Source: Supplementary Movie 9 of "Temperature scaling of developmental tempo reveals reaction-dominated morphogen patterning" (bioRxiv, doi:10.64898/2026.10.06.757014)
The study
The authors raise embryos of the Japanese rice fish medaka (Oryzias latipes) at several temperatures between 18 and 33°C and study the Nodal signalling protein Squint, which helps pattern the germ layers around gastrulation.

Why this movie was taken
It follows Squint made from its own gene in living embryos at two temperatures. The fish are a knock-in line with superfolder GFP inserted into the squint gene. Green is Squint-sfGFP; magenta is H2A-mCherry, which labels nuclei. Light-sheet time-lapse, one image every 2 min. Two panels in the upper half of the frame: 18°C left, 28°C right; the lower half is black. Scale bar (bottom right of the 28°C panel) 50 µm. No clock is printed, and the start age, total duration and how the two panels are aligned in time are not stated. The view is not stated.

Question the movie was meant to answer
Where and when is the Squint-sfGFP signal seen in embryos kept at 18°C and at 28°C, and how does it change over time in each?

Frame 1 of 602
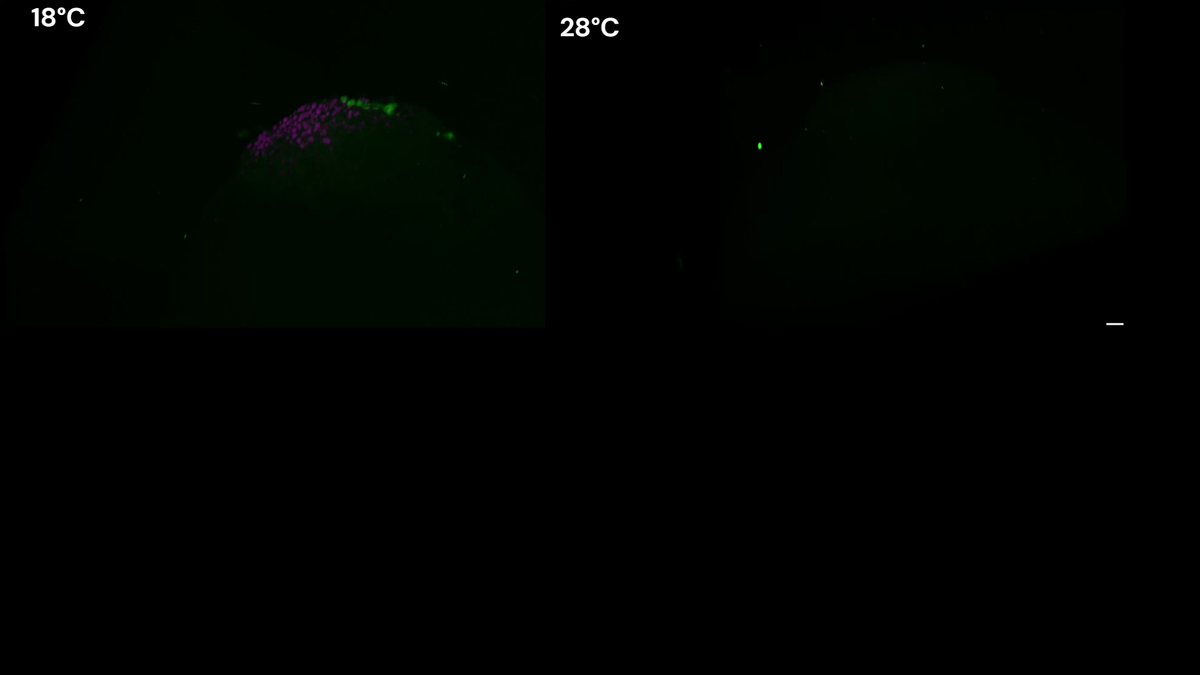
A medaka embryo at this stage is a cap of dividing cells, the blastoderm, sitting on a large yolk. In fish generally, Nodal ligands such as Squint are made near the blastoderm margin and in the yolk syncytial layer beneath it. They are secreted, bind activin-type receptors with a co-receptor, and drive Smad2 into nuclei, where it switches on mesendoderm genes; Lefty feedback limits their spread. Because sfGFP is fused to Squint at its own locus, the signal reports protein made under native control, both inside producing cells and after release. Temperature changes developmental pace along with production, movement and breakdown of the ligand, so the comparison asks whether the Squint pattern changes too.

At 18°C the embryo already has a many-celled cap, with H2A-mCherry nuclei packed over one flank of the yolk. Green signal is confined to a row of clumps along the cap's upper edge, plus a small patch further along. These could be Squint-producing cells, but autofluorescent or dying cells could look similar; persistence and spread should help decide. At 28°C only a faint yolk-like outline shows, without nuclei or convincing Squint; the isolated bright speck lies off it. This embryo may be younger or not yet expressing the reporters, so the panels cannot be assumed stage-matched.

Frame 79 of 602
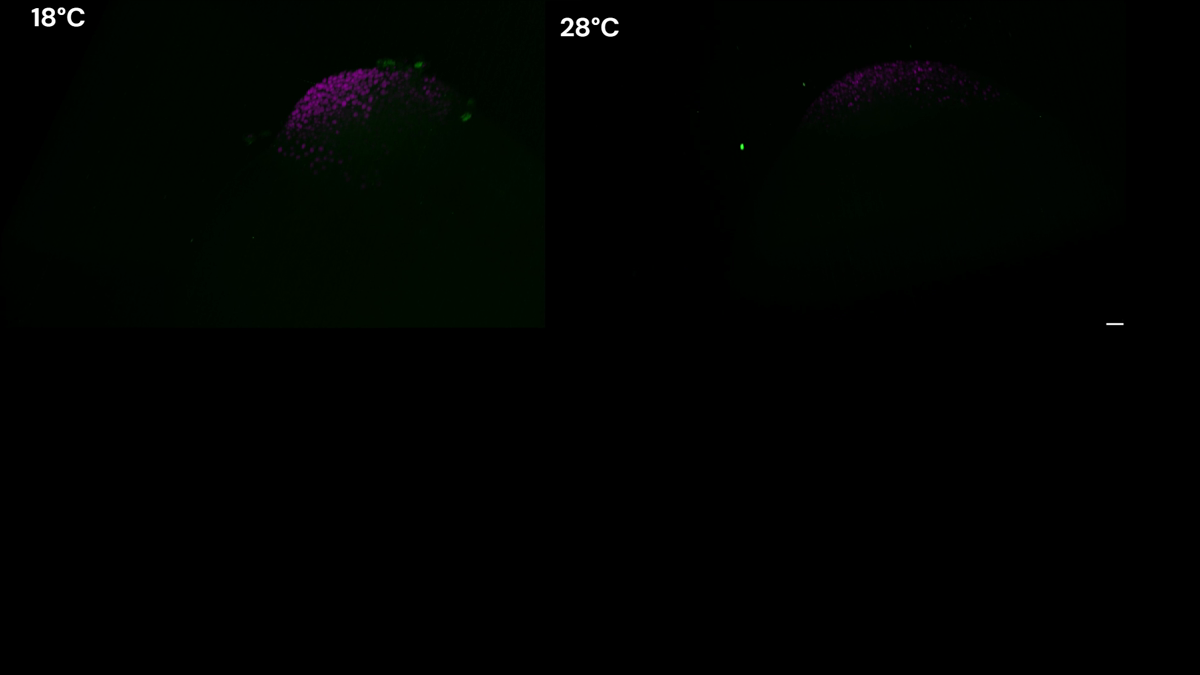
The 28°C embryo now shows its own blastoderm: H2A-mCherry nuclei emerge faintly over the cap within the first 25 to 45 min, then brighten together across it. The two panels repeat images at different rates, so at 2 min per distinct image this interval spans about 1.7 h at 28°C but only about 1 h at 18°C. Such a gradual, cap-wide rise probably reflects reporter expression starting after the genome switches on, plus mCherry maturation. This supports that embryo having started younger. No Squint-sfGFP is evident there yet; the bright speck stays off the embryo.

At 18°C the cap shows a denser, brighter field of nuclei, probably through division and accumulating reporter, although early rotation also brought more of it into view. Sparse, widely spaced nuclei lie beyond its dense part. They could be blastoderm cells with weaker reporter on the deeper flank, or nuclei of the yolk syncytial layer, where Nodal ligands are made in other fish; no distinct Squint signal surrounds them. The original clumps persist, but dim without spreading and now lie largely outside the nuclear layer. Autofluorescent surface material or shed cells therefore seem more likely than a Squint source.

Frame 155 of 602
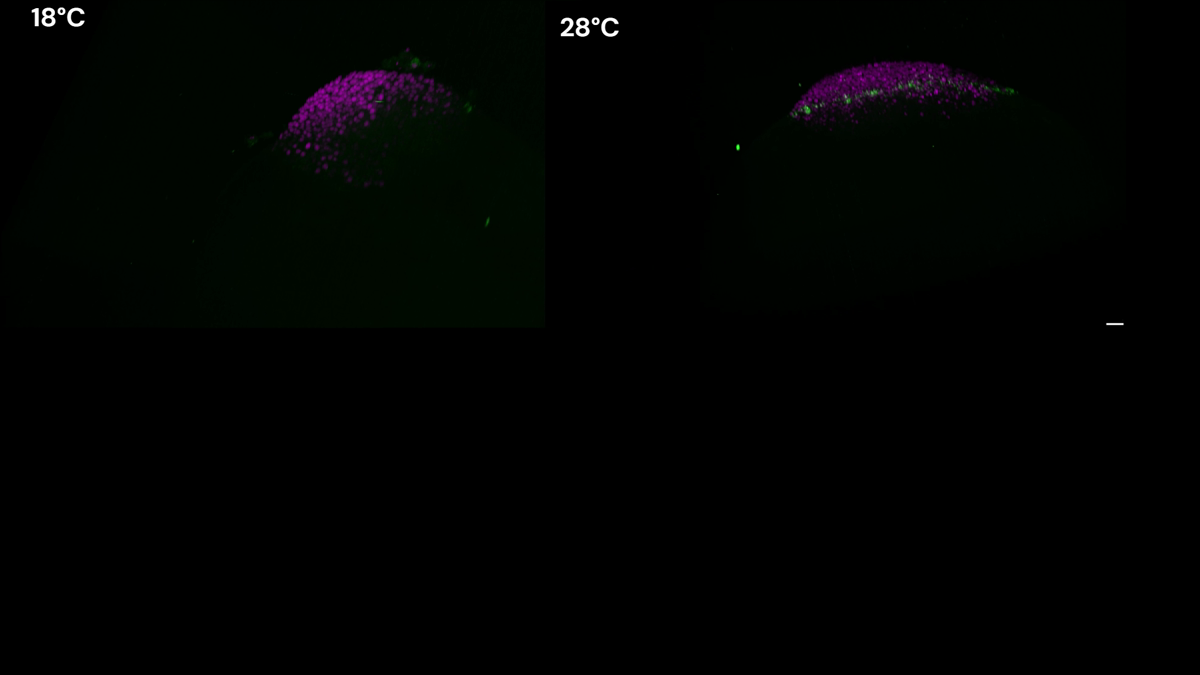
The 28°C embryo has now switched on detectable Squint at its blastoderm margin. Squint-sfGFP first appears as faint patches about 35 min into this roughly 1.5 h interval, then strengthens and joins into a clumpy, still broken band along the visible margin within about another hour. It arises at several sites rather than sweeping from one source, suggesting that many marginal cells begin production together; the brightest clump lies at one end. The band separates densely packed blastoderm nuclei from sparser ones, probably of the yolk syncytial layer, so either layer could contribute. The clumps probably mark producing cells or ligand concentrated in secretory or endocytic compartments; any dim, spread fraction would be missed. The margin has not clearly advanced over the yolk, so Squint appears before obvious epiboly.

At 18°C, over about 1 h, H2A-mCherry nuclei brighten and more sparse nuclei appear on the yolkward flank, but no marginal Squint band forms. The old clumps fade further, strengthening the case against their being a Squint source.

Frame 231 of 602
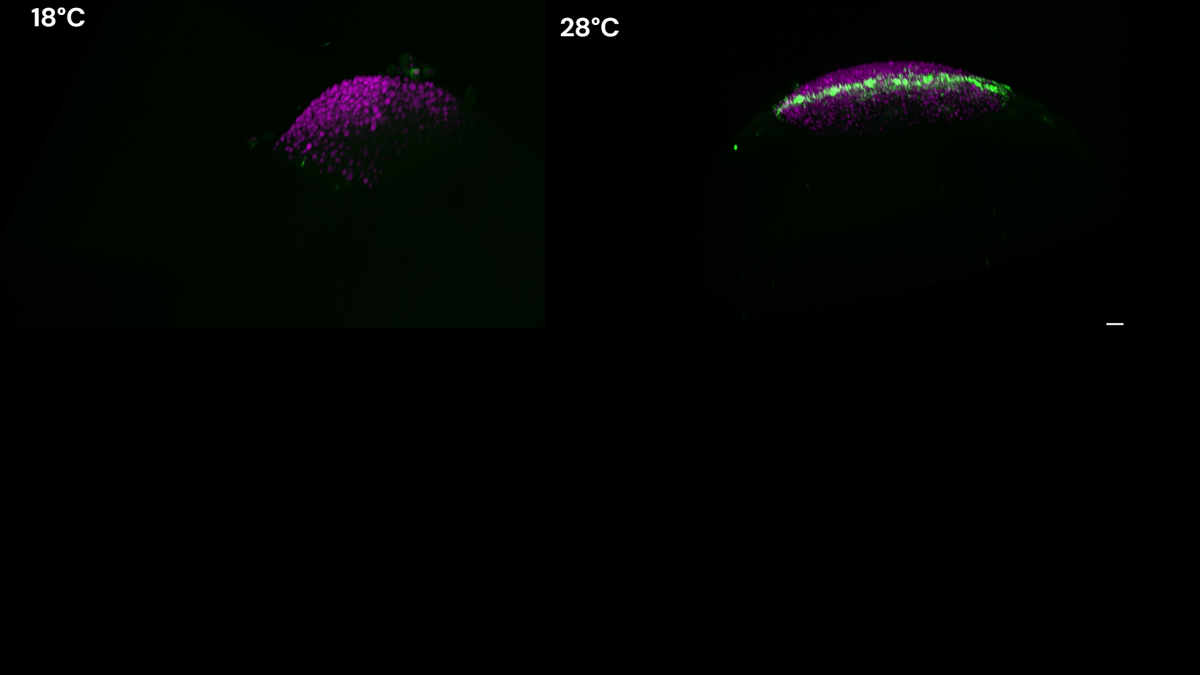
The 28°C embryo keeps building up Squint at its blastoderm margin. Over about 1.5 h the broken row of Squint-sfGFP clumps fills in steadily, from about a third of the visible margin to nearly all of it. Several of the brightest clumps hold their relative positions as weaker signal between them rises, so neighbouring cells are probably joining in or accumulating ligand. In zebrafish, Nodal signalling raises squint expression (PMC9178097), which could fill gaps this way; continued production and sfGFP maturation would look similar. The band also thickens, with dimmer signal among nearby yolk-side nuclei, but the rest of the cap stays dark. That fits local production with short-range spread, although the yolk syncytial layer may contribute. Nuclei beyond the band become denser without extending clearly further over the yolk, so strong epiboly is still not evident.

The 18°C embryo, in about 1 h, shows its first possible Squint. Small specks appear at two places on its yolkward edge early in the interval and recur there; one brightens sharply at the end. They are too sparse to call a band. The old clumps outside the cap now fluctuate, and one carries a nucleus-like mCherry spot, which fits shed cells.

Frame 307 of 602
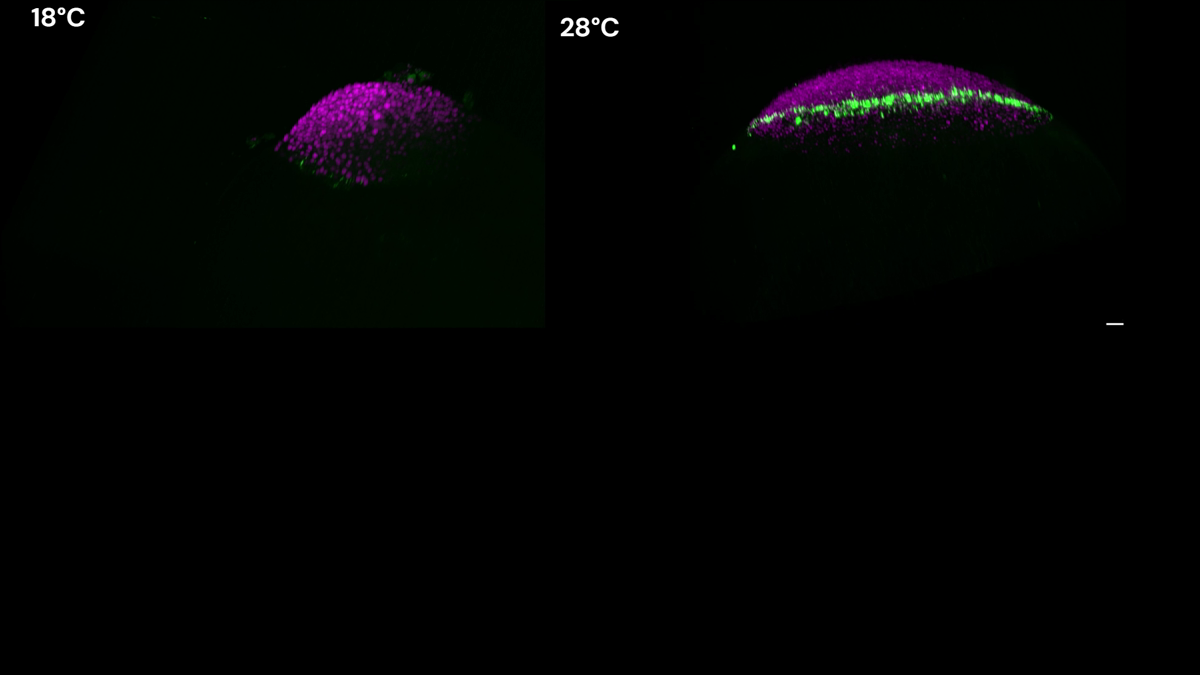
The 28°C embryo now appears to begin epiboly, carrying its Squint source along with the advancing blastoderm margin. Over about 1.6 h the cap broadens and its margin shifts roughly 40 µm yolkward, faster in the second half; some rotation could add to this. The outermost yolk-side nuclei move less, so the margin closes over the sparse, probably syncytial nuclei. Squint-sfGFP stays bright at this moving edge without filling the cap, which suggests that marginal cells keep producing it while any detectable spread stays short. Dim signal on the yolk side recedes as the band narrows to brighter clumps with short yolkward projections. A blurred patch among the yolk-side nuclei appears and vanishes within about 1.2 h, too isolated to call a second Squint source.

The 18°C embryo's nuclei become more numerous, consistent with continued division over about 1 h. Its crown sinks slightly while its yolkward edge stays put, so the cap seems to flatten, unless it tilts. Its yolkward-edge specks persist and become slightly more numerous, so they may be the first Squint, but no band joins them.

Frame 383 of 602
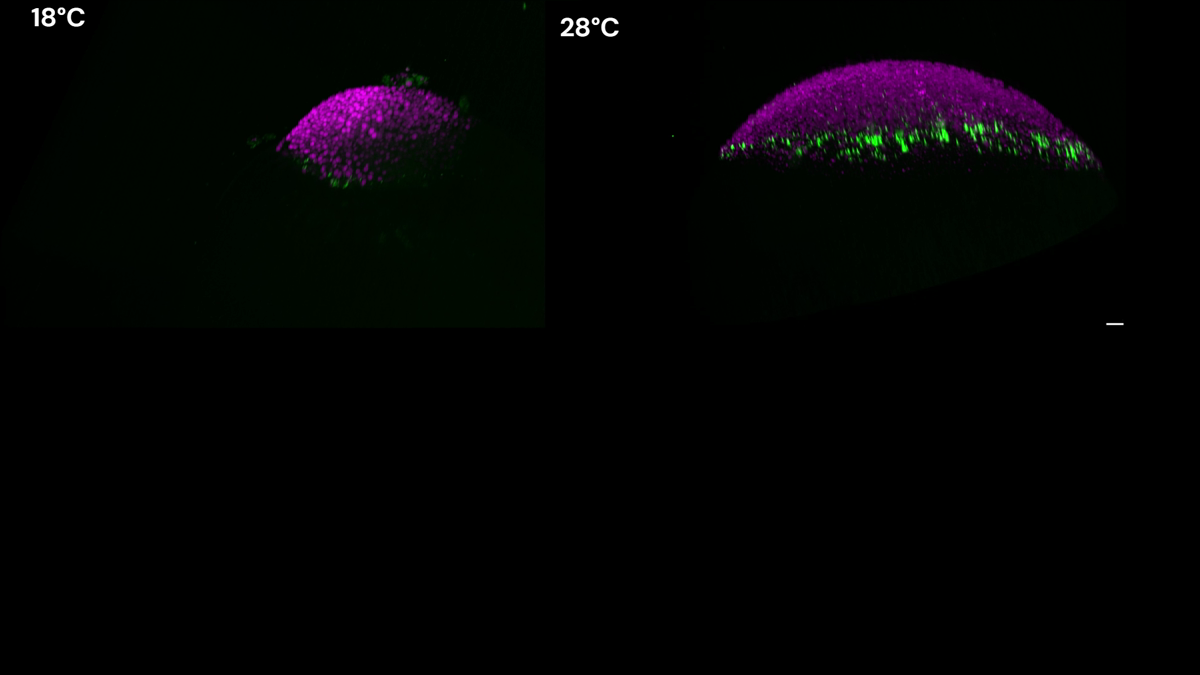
The 28°C embryo is now clearly in epiboly. The blastoderm thins and widens over the yolk, and its margin travels roughly 100 µm in about 1.5 h, just over 1 µm per minute, more than twice the previous advance and still slightly accelerating. It gains on the sparse yolk-side nuclei, whose exposed zone shrinks.

Squint stays with the moving margin, but its nearly continuous band breaks progressively into separate clumps and streaks over a wider belt, reversing the narrowing in my last note. The visible margin widens by about a quarter, so stretching could pull producing cells apart. Cell rearrangement, or some cells lowering production, probably adds to the gaps. Small, weaker puncta reach a short way into the cap while most of it stays dark; these could be scattered producing cells or ligand taken up by neighbours. Internalisation of marginal cells cannot be resolved here.

The 18°C cap does not expand in about 1 h. Its yolkward-edge clumps persist and grow slightly, strengthening the case for weak, patchy Squint onset without a band.

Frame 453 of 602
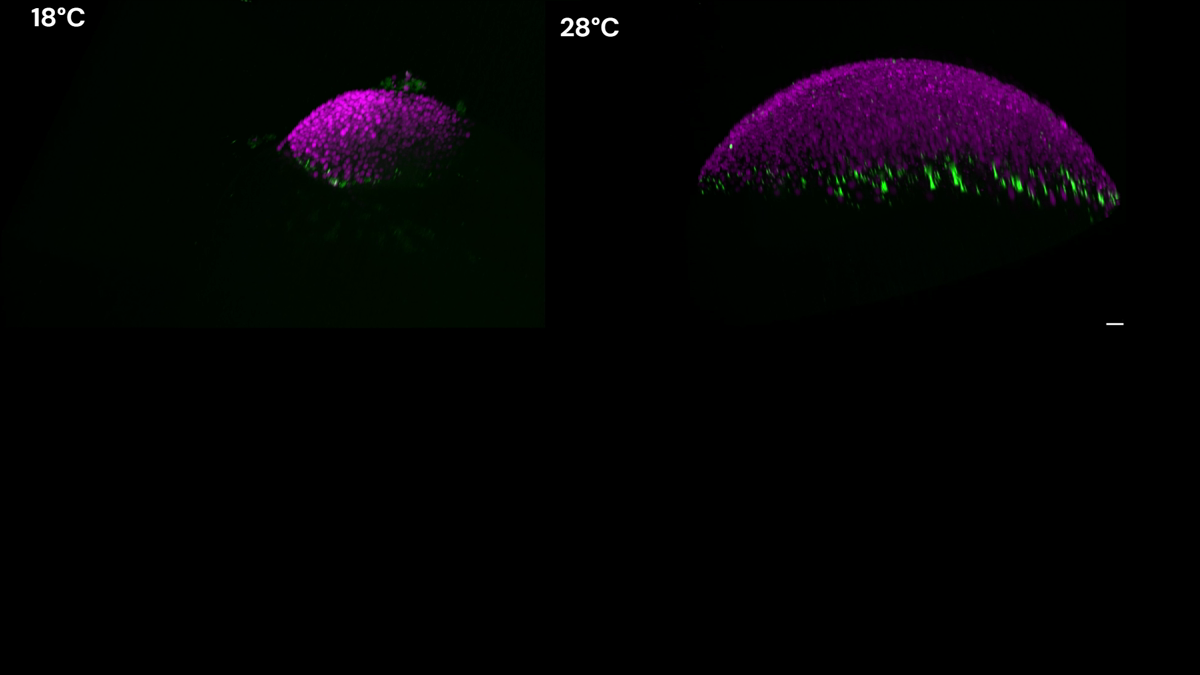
The 28°C embryo continues epiboly, and Squint now becomes restricted to fewer cells or cell groups at the advancing edge. The margin moves roughly another 100 to 125 µm over about 1.4 h, only slightly faster than at the end of the last interval, so the earlier acceleration has nearly levelled off. The brightest Squint-sfGFP clumps keep their order as they travel with it, which favours sources carried by the margin over a wave of new expression.

Between them, weaker clumps and puncta reaching into the cap progressively fade, leaving separate, yolkward-pointing streaks; total marginal Squint signal drops by about a third. The visible margin widens only about a tenth, so stretching alone cannot explain these gaps. Falling production with ligand turnover, perhaps through Lefty feedback, or cells moving deeper probably contributes. The streaks extend beyond the densest nuclei, so the yolk syncytial layer remains a possible source. Nearby nuclei also look elongated, so streak shape may partly be optical.

The 18°C cap still does not spread in about 0.9 h; its few yolkward-edge Squint clumps persist without joining.

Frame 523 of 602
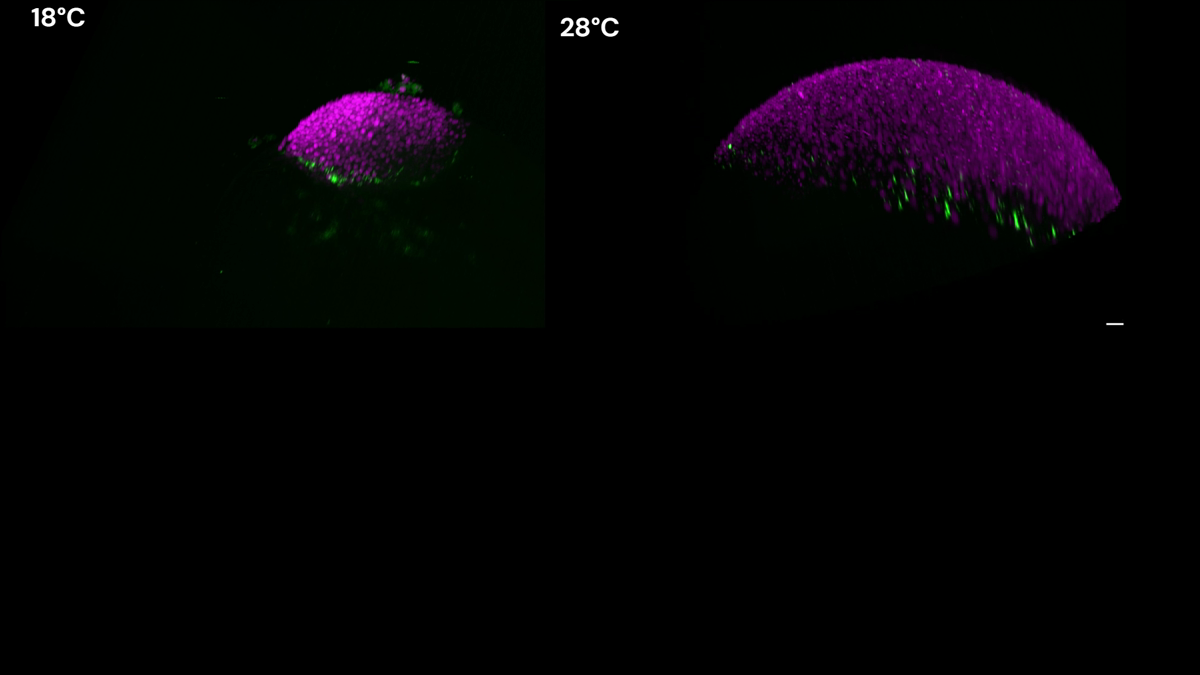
The 28°C embryo continues epiboly while its Squint domain shrinks. Over about 1.4 h, weaker Squint-sfGFP clumps fade along much of the margin, and even the brightest streaks thin and dim, most clearly in the second half. About a third of the signal is lost before the embryo visibly tilts, so the decline is not only a change of view. Lower production with continued ligand turnover fits, though cells moving deeper would also dim the signal. The surviving streaks now lie beyond the dense blastoderm, among large, sparse nuclei, which strengthens the case for a yolk syncytial source; deep marginal cells remain possible. From about the middle of the interval one end of the margin lifts as the other drops, faster toward the end, so the embryo has probably tilted, hiding some Squint, rather than advanced unevenly.

The 18°C embryo now builds a clearer Squint domain within about 0.9 h: its clumps brighten and extend along the yolkward edge into a broken row. Blotches over the yolk also brighten, so background may contribute, but the sharp marginal clumps support real onset. Its cap still does not spread, so Squint again appears before obvious epiboly.

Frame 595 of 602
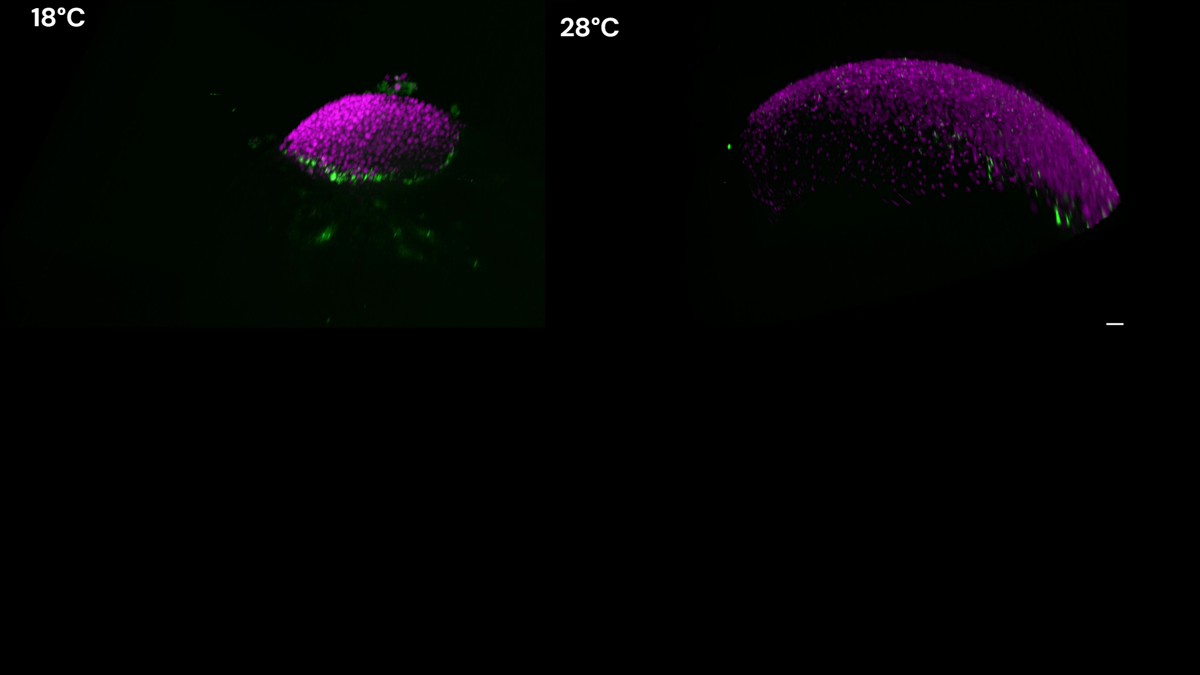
The 18°C embryo now assembles a nearly continuous Squint band. Over about 1 h, Squint-sfGFP clumps brighten and fill in along the blastoderm's yolkward edge, round to its far end, while the cap still does not spread. From first specks to band took roughly 5 h here, against about 1.5 to 2.5 h at 28°C, so the same margin-first sequence runs more slowly in the cold embryo. Diffuse yolk blotches brighten alongside the band; they could be autofluorescence or Squint-sfGFP in the yolk syncytial layer.

The 28°C embryo keeps turning, as I suspected: over about 1.4 h dense blastoderm withdraws from one side, uncovering many sparse nuclei over the yolk, while surviving Squint streaks shift together with nearby nuclei. Convergence of deep cells toward the denser side could add to this. Belts of sparse nuclei repeatedly look stretched obliquely and are round again within a few minutes, so brief jerks, perhaps contractions, probably smear them during a scan. Several weaker streaks fade early, although part of the margin may be turning out of view. The newly exposed nuclei, possibly syncytial or enveloping-layer, carry almost no Squint, which weakens my case for a broad yolk syncytial source; late Squint stays confined to a few sites near the dense margin.

